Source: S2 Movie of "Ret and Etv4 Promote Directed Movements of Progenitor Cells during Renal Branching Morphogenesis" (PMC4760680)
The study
The authors culture fetal mouse kidneys and film them by time-lapse fluorescence microscopy, to follow how cells of the ureteric bud (the branching epithelial tube that forms the collecting ducts) behave, and what the receptor Ret and the transcription factor Etv4 do in this.

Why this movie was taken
It is a lineage-tracing experiment in a Ret-CreERT2/+; Rosa26R-tdTomato/+; Hoxb7-myrVenus/+ kidney, excised at E12.5, given 1 µM 4-OH tamoxifen for 1 h, washed and cultured. Green (myrVenus) shows the whole ureteric bud epithelium. Red (tdTomato) permanently marks cells in which the drug-activated Cre, made where Ret is expressed, has acted, and their descendants. Ret is known to be expressed in bud tips but not in the trunks behind them. Left panel: green plus red; right panel: red only, same field. Images every 20 min by the caption; yellow clock h:min:s on day 1, then d:h:min:s, with a gap from about 21 h 22 min to 1 d 1 h 9 min. Scale bar 100 µm. The authors added white arrows in the last frame.

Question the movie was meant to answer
Where in the ureteric bud are the red cells and their descendants found over time as the kidney grows in culture?

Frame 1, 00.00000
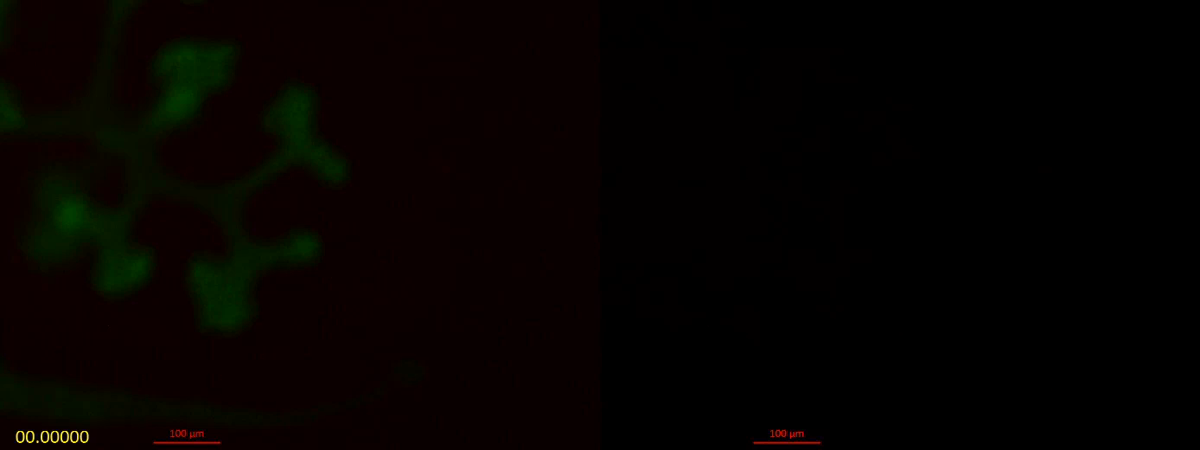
The ureteric bud is an epithelial tube that is branching through unlabelled mesenchyme, and in this cultured kidney its tips are still actively forming new branches. The myrVenus-marked epithelium already has narrow trunks ending in swollen tips, several of them broadened or two-lobed as if starting to split. The tips look brighter than the trunks, probably because more membrane is packed into their thicker epithelium. The faint strand running separately below the tree may be the nephric duct, which also expresses Hoxb7.

From other work, the mesenchyme around each tip secretes GDNF. GDNF activates Ret on tip cells, sustaining Etv4 expression, proliferation and branching. As a tip advances, some of its progeny stay in the tip as progenitors while others are left behind to build trunk.

The experiment asks how the descendants of Ret-expressing cells divide between these fates. The tamoxifen pulse lets Cre recombine the reporter in some of those cells, and the mark is then inherited even if a daughter turns Ret off. No tdTomato is detectable anywhere yet. This does not mean labelling failed: Cre must enter the nucleus and excise the stop cassette, and then tdTomato must be made and mature, which usually takes hours. This frame is therefore the unlabelled baseline.

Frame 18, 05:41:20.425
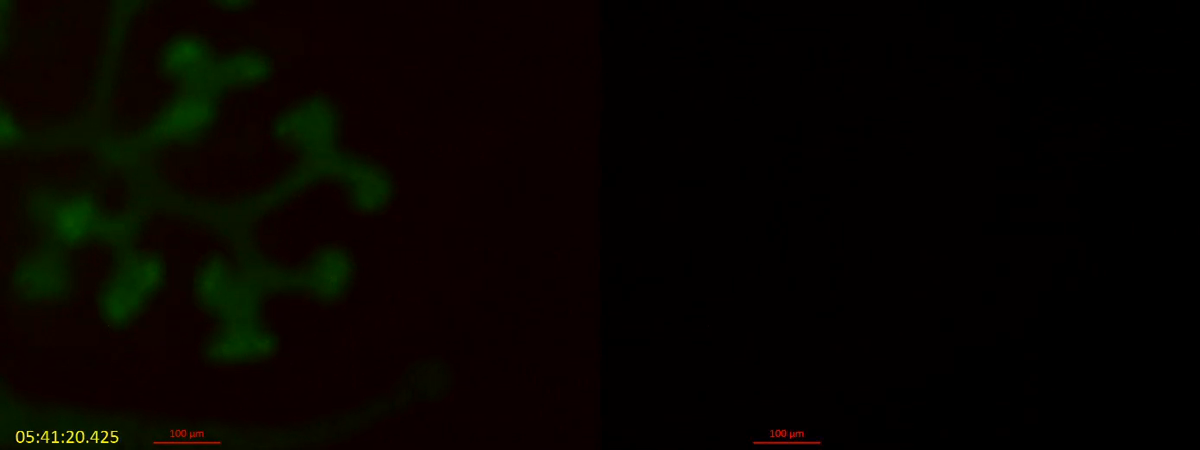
The bud is growing and branching at its ends, while the older trunks keep their connections. The upper tip has resolved from a broad swelling into two lobes. The lowest tip has flattened across its leading edge into a T, the usual prelude to bifurcation, and the slender side branches have swollen into round ampullae. These changes build gradually over nearly six hours, as expected if proliferation and cell rearrangement remodel the tip epithelium, probably driven by GDNF–Ret signalling; single cells cannot be resolved to test this. The outer branch points also move outward, so trunk elongation or flattening of the explant contributes to the tips' advance.

tdTomato is still undetectable in tips and trunks. Recombination may already have occurred, with too little mature protein to see. Meanwhile the tips are remodelling, so cells marked early could already have moved or divided before they light up: the first visible red pattern will not exactly map where Cre acted.

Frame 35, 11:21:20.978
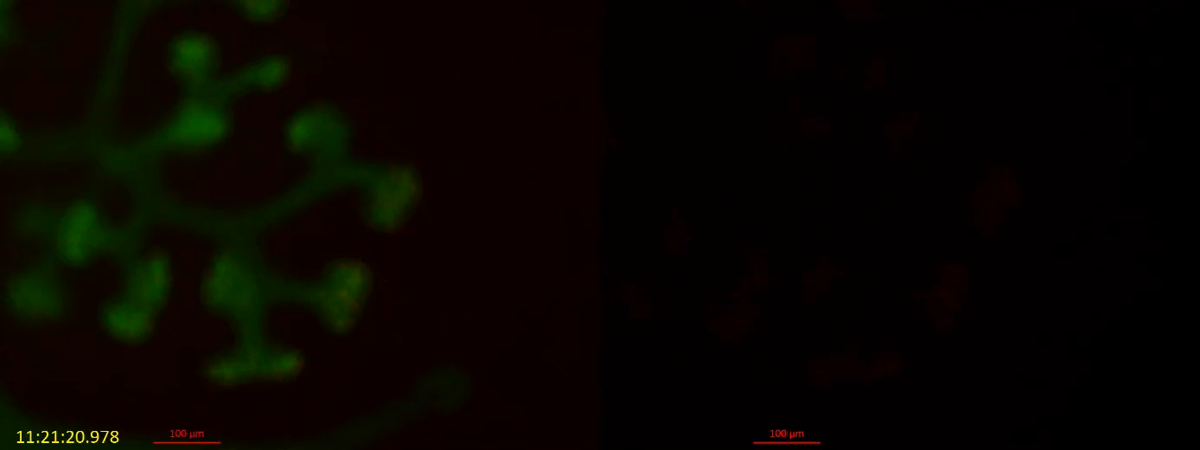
The recombined cells now declare themselves, and they sit in the bud tips. tdTomato becomes faintly detectable in the two outermost side tips and the lowest tip at about 8 h, and by about 10 h it appears in most tips across the tree, while the trunks stay dark. This fits Cre having acted where Ret is expressed. The gradual rise is probably reporter protein accumulating and maturing rather than new recombination, since the drug was washed out. The earlier appearance in some tips may mean more labelled cells there or better focus, not earlier Ret activity. Within a tip the label is speckled, suggesting that only some cells recombined. Weak trunk label could still be below detection.

The labelled tips keep remodelling: the lowest T widens from roughly 90–100 to 130–140 µm with its ends becoming distinct, and the two outer side tips broaden into flat fronts, probably preparing to split. Marked cells are thus starting out in actively branching epithelium, so their later positions can show whether descendants stay in tips or enter trunks.

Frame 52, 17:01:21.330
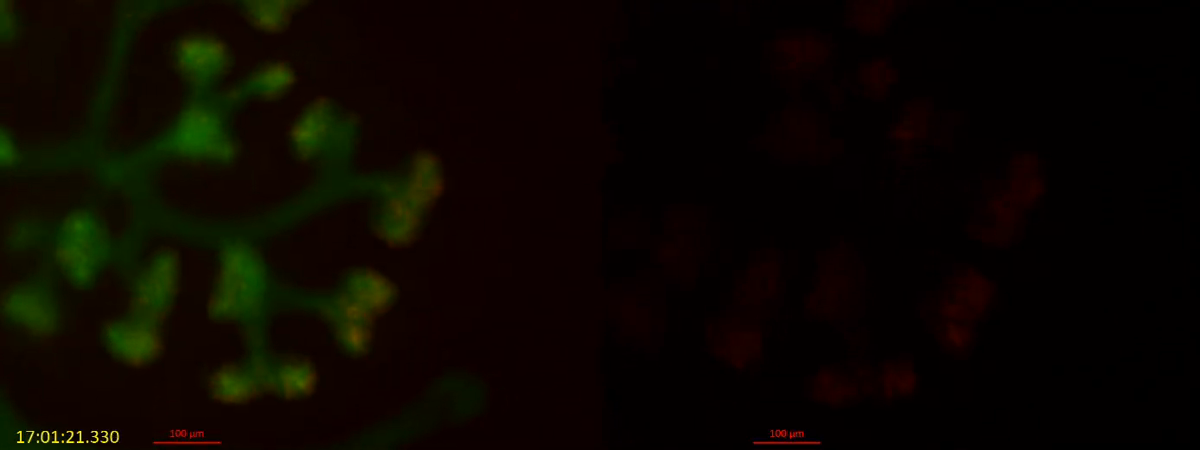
Labelled cells are being partitioned into both daughters as the tips bifurcate. The lowest T resolves into two rounded ampullae joined by a narrower bridge. The lower outer side tip gains two lobes with a shallow cleft between them, and the upper one broadens from roughly 105 to 150 µm across. tdTomato appears in every one of these new lobes, so the marked cells behave as tip progenitors that seed both branches. Some of the strongest label in the lower side tip lies where its two lobes join, so marked cells are present at the forming cleft as well as at the leading ends.

The tdTomato signal rises gradually, most strongly in the outer tips, and breaks into brighter patches. Continued protein accumulation probably explains most of the rise; the patches could be small clones or chance clusters of recombined cells, which this resolution cannot separate. The long, older trunks remain dark, consistent with Cre not having acted there. A faint hint of label may be present in the short stalk behind the lowest pair, where tip descendants could be entering new trunk, but it is too weak to be sure.

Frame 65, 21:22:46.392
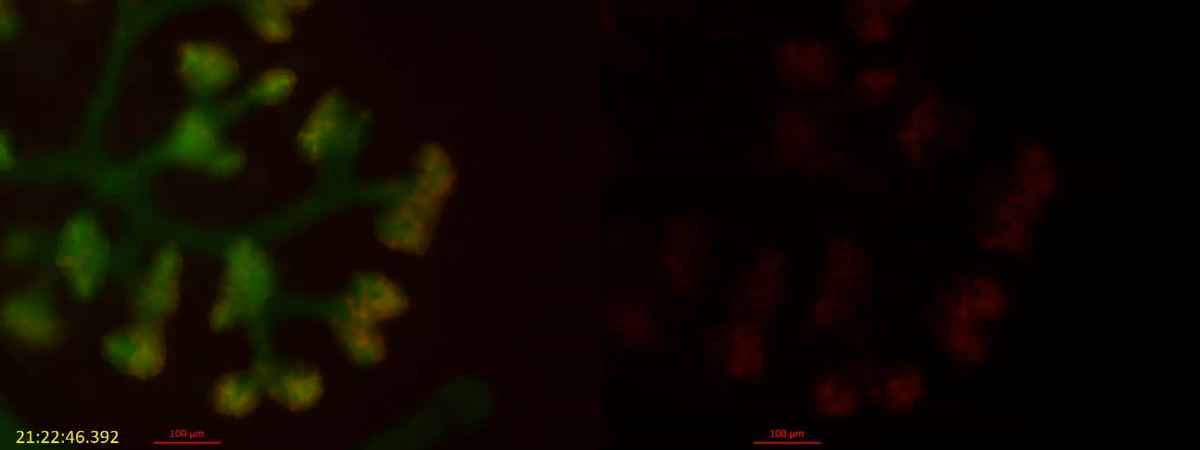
The labelled population stays with the growing tips as the outer ones complete another round of splitting. The lower side tip now has two distinct ampullae separated by a deepening cleft, and the upper one keeps widening, from about 150 to 170 µm, without yet separating. The lowest pair round up and swell. tdTomato fills every lobe as scattered, brighter patches, as expected if many marked cells were distributed to both daughters; growth of individual clones cannot be followed here.

Marked cells still lie where the lobes of the lower side tip join. Together with persistent specks in the short stalk behind the lowest pair, this strengthens the case that some tip descendants are entering newly forming trunk.

The older trunks remain dark. Inner tips have become easier to see in the tdTomato channel, probably because protein is still accumulating, so rising brightness alone does not measure proliferation.

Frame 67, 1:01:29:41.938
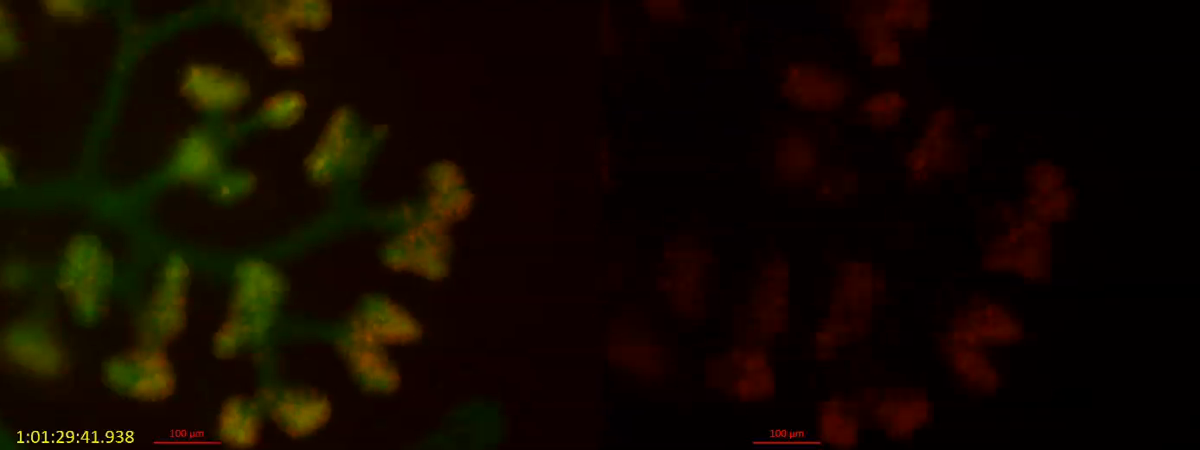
The outer tips have turned widening into real bifurcation, and tdTomato-marked cells now populate both daughters and the epithelium joining them. The upper side tip, an unbroken bar before the recording gap, has pinched into two lobes joined by a labelled waist, with one lobe already flaring. The lower side tip's two lobes have lengthened around a deeper cleft. Most of this happened unseen during the nearly four-hour gap; in the last 20 minutes the whole tree shifts together by about 24 µm, without visible growth.

Marked cells also reach back to where these paired lobes meet their stalks. As the lobes advance, cells there are probably beginning to become trunk, although lingering connecting tip epithelium would look similar. The older trunks remain dark apart from a few faint specks on the upper one, which could be rare labelled cells or autofluorescence, so there is no sign of many labelled cells moving far back into them. Specks have become detectable in a previously almost dark inner bud, probably through further reporter accumulation rather than arrival of new cells.

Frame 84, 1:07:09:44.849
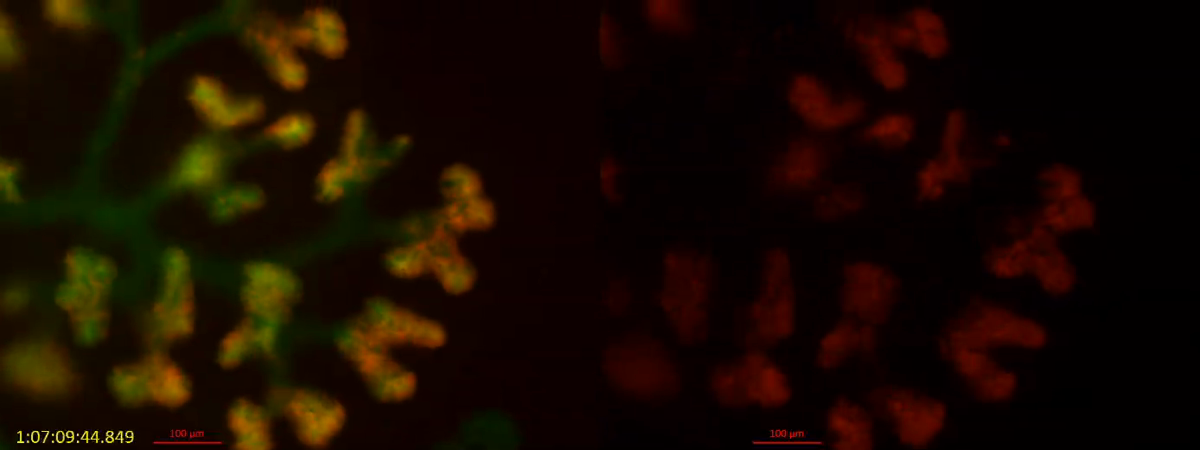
The bud is carrying marked cells into another generation of branches and, increasingly, into the segments connecting them. In the upper side tip, the lobe that had been flaring is indented into two diverging ampullae, and the lobe beside it bends and begins to swell at both ends. The lower side tip draws out into a V as its arms lengthen. The longer arm's end moves nearly 40 µm in just under six hours; the trunk junctions shift by about 20 µm over the same time, mostly in one direction, so part of this is movement of the whole tree. Measured from their parent branch points, the longer arm and the outer ampullae still gain about 15–25 µm, so local growth and cell rearrangement at the ends probably contribute the rest.

tdTomato marks the new lobes and the narrowing bridge between the upper pair, which strengthens the idea that some tip descendants remain behind to form new trunk. An inner branched bud also thins into slender arms, one labelled most clearly at its end.

The older trunks stay essentially dark although tdTomato has brightened in nearly every tip, so there is still no sign of extensive backward spread. Parallel brightening again fits reporter accumulation, with proliferation unresolved.

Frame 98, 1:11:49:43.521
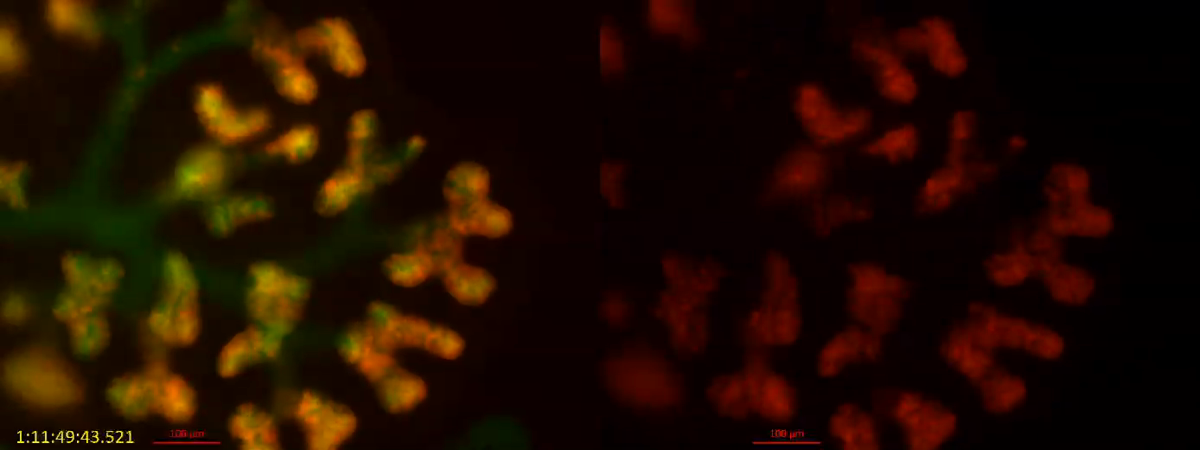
The bud completes a second round of splitting in its upper side tip, and tdTomato-marked cells occupy both the new ampullae and the short segments joining them. The split lobe's two ampullae diverge while the sister lobe forks as well, so one original tip has become four marked ends joined by marked epithelium. In the lower V, the base of the longer arm pushes out a small side bud, at first less labelled than its surroundings. The longer arm's end moves about 30 µm in 4 h 40 min. The trunk junctions drift about 10–18 µm meanwhile, so its gain on its parent branch point is nearer 15 µm, and the outer ampullae gain about 15–25 µm on theirs. The tips are therefore outgrowing the trunk as well as being carried with it.

The inner bud shows the mosaic best. tdTomato runs along one arm as it lengthens and its end swells, but the slender side arm has only sparse patches and a marked end. Unmarked cells persist beside marked ones, so labelled cells have not taken over the tips. Marked connecting segments fit tip descendants being left behind as new trunk.

Older trunks stay almost dark, apart from faint specks on the upper one that could be rare labelled cells or autofluorescence. The late brightening affects both markers, so it does not indicate proliferation.

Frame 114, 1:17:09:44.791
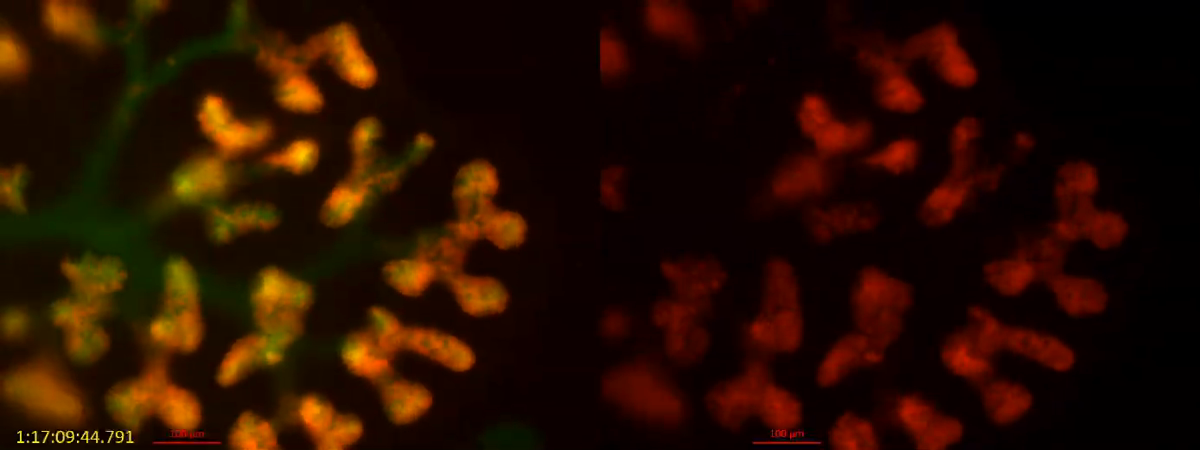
The bud is elongating the branches it has already made, and the segments between sister tips narrow into stalks that keep their tdTomato-marked cells. Over 5 h 20 min the outer ampullae move about 20 µm farther from their parent branch point and the longer arm of the lower V about 15 µm, while the trunk junctions drift a further 8–14 µm. The ampullae show no clear slowing. The V also divides again: its base rounds into a strongly marked ampulla and the side bud lengthens, so this tip too now has four ends around marked connecting segments.

The inner branched bud becomes more dumbbell-like. Its ends stay swollen while its middle thins, and a thin streak of marked cells persists along the base of its mostly unmarked side arm. Nearby, a rounded tip trails a tapering marked neck into an unmarked stalk. That gradient is what would be expected if tip descendants are left behind as new trunk, although individual cells cannot be followed here.

Most older trunks remain essentially dark. A diffuse tdTomato tail now extends from the inner bud nearest the main trunk junction back along its stalk, a possible exception, though blurred light from the marked bud could contribute. tdTomato strengthens relative to myrVenus in many tips, probably through continued reporter accumulation, while unmarked patches persist.

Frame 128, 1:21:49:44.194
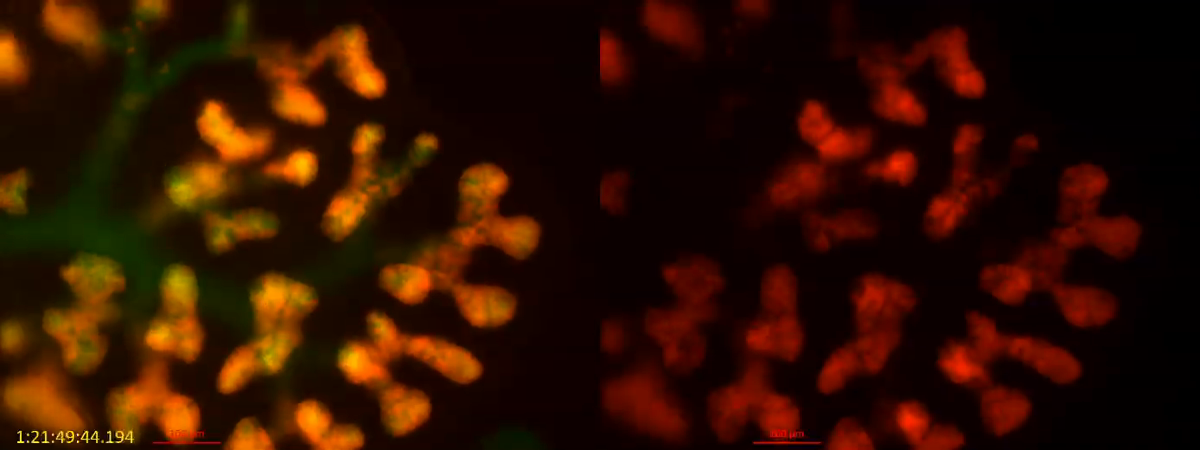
The bud is still extending at its periphery, and the segments behind its new ampullae are narrowing into short stalks that carry tdTomato-marked cells. Over 4 h 40 min most outer ampullae and the longer arm of the lower V gain roughly 10–20 µm on their parent branch points. The trunk junctions themselves drift by about 6–20 µm, so apparent tip speed overstates growth. The V's longer arm keeps about the same pace as before, near 3 µm per hour, so it does not continue to slow.

Remodelling also continues farther in. One previously tapered bud gains a waist between a rounded end and a broader base, and the small side bud at the base of the V swells. The slender side arm of the inner bud rounds up at its end, with marked patches scattered among unmarked cells along its length. This mosaic is what would be expected if marked and unmarked tip descendants are both left behind as the end advances, probably becoming trunk.

Most older trunks remain essentially dark, so label is largely confined to tips and the segments nearest them. The diffuse tail behind the inner bud persists in its stalk, and a few specks and a faint patch lie on the upper trunk; whether these are marked cells is uncertain.

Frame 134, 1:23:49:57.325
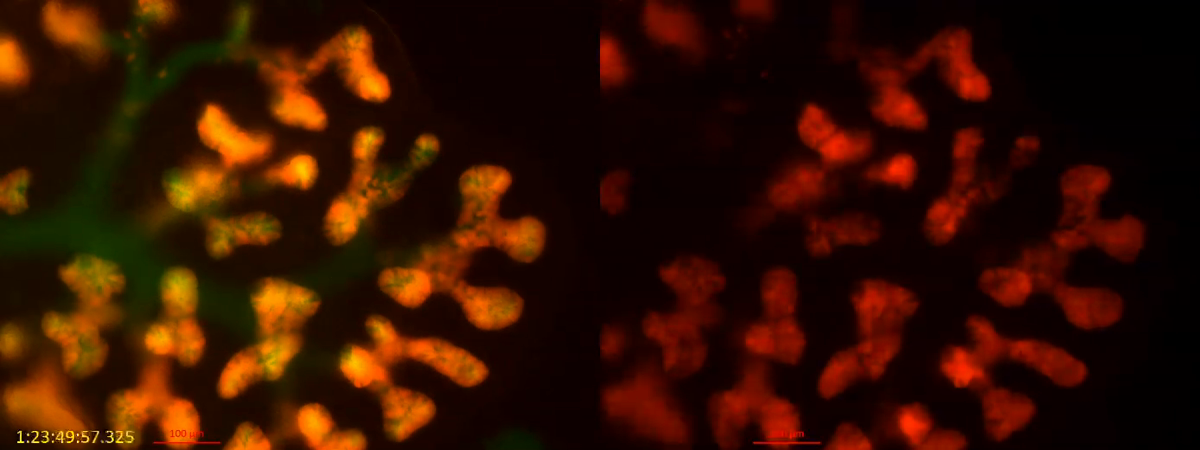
The bud is still reshaping its peripheral tips, and little net extension can be resolved. Over two hours the outer ampullae and the longer arm of the lower V move roughly 8–9 µm, but the trunk junctions drift about 3–8 µm at the same time, leaving only about 3–6 µm relative to the parent branch points for most tips. That is too small, over so short a time, to say whether extension is slowing. The uppermost ampulla of the upper side group flattens across its front, and the V's shorter arm broadens toward a triangle. Both may be early steps toward another split, but neither has formed a cleft.

tdTomato-marked cells keep their distribution: throughout these tips, the bridges between sister ampullae and the short stalks behind them. Along the inner bud's slender side arm, marked and unmarked patches are interspersed; they look crisper now because the image is sharper, not because cells rearranged. Most older trunks remain essentially dark, so tip descendants are found mainly in new distal segments, with no sign of extensive spread into trunk that existed before labelling.

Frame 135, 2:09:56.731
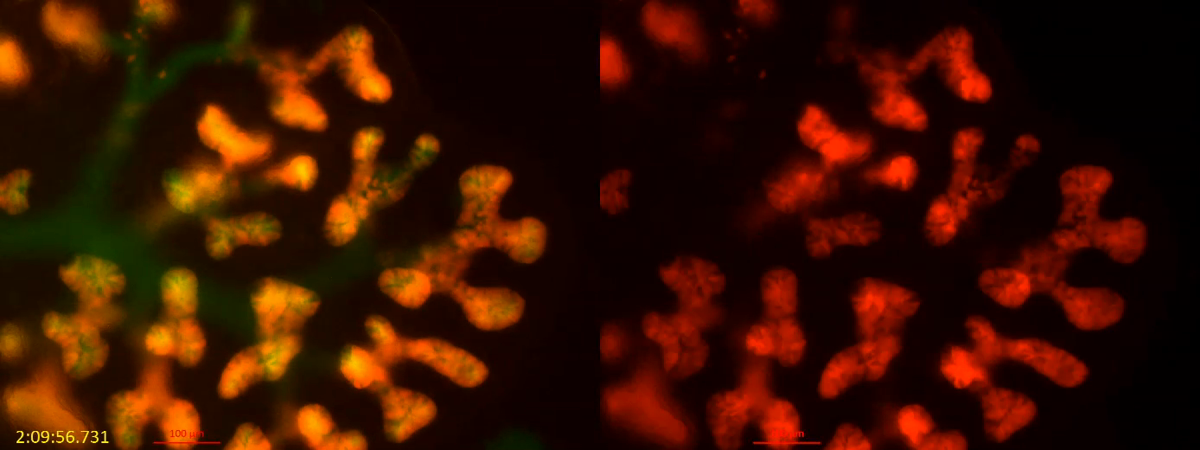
The bud has not visibly grown or branched over this interval, which is about 20 minutes if the clock means 2 d 0 h 9 min. Its ampullae, stalks and inner trunk junctions hold their outlines. At the earlier pace of roughly 4 µm per hour, little movement would be expected. tdTomato looks about 1.3 times brighter in the red-only view but is unchanged in the merged view, so this is display scaling, not new recombination or a burst of synthesis.

The image is also crisper and confirms that the epithelium is mosaic. Small dark gaps, about the size of cells or small groups, separate marked patches within the rounded tips, and marked patches are scattered along the inner bud's slender side arm. Marked descendants therefore populate both ampullae and the segments joining them, without displacing unmarked cells.

Most older trunks stay essentially dark even in this brighter view, making extensive backward spread less likely. Two exceptions stay ambiguous: the specks along the upper trunk, which could be rare labelled cells or autofluorescence, and the diffuse tail in the stalk behind the inner bud, which could be marked cells or blurred light from the bud.

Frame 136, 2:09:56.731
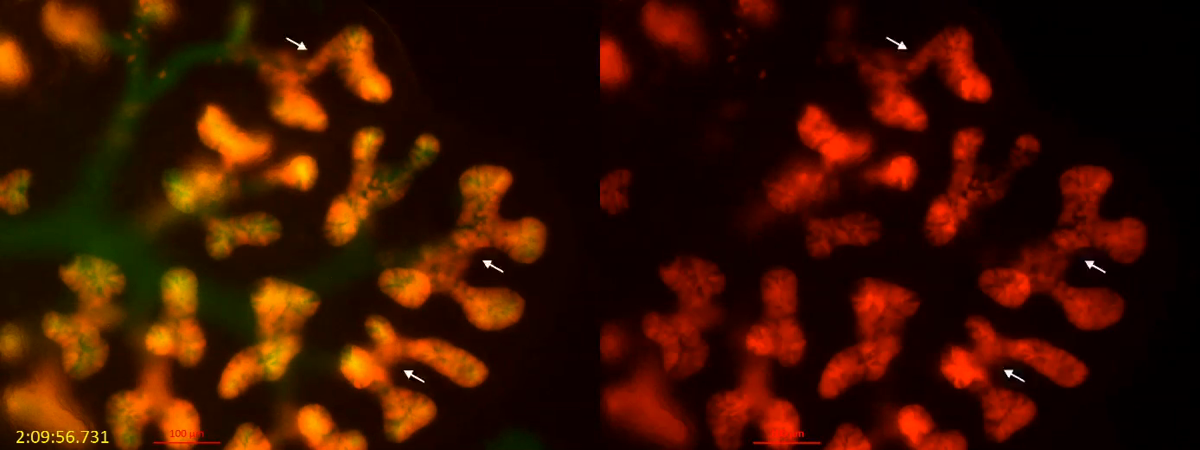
The bud itself has not changed: this is the same image at the same clock time, with the authors' arrows added. The arrows pick out tdTomato-marked connecting segments rather than tips: a slender stalk in the uppermost branch, the bridge between sister ampulla pairs in the upper side tip, and the junction of the lower V. All three took shape during filming, from tips that were still broad or lobed at about 17–25 h, and the two side-tip segments now each lie between four ampullae. Their marked cells are best explained as tip descendants left behind while others advanced into the daughter ampullae.

Ret-lineage cells thus both stay in tips and contribute to new trunk, whereas most trunk that existed before labelling remains almost dark. Because the mark is permanent, label in a stalk records ancestry, not current Ret expression. Individual cells were not followed, so whether single progenitors gave rise to both fates, and whether every connecting segment has matured into trunk, remain open in this movie.

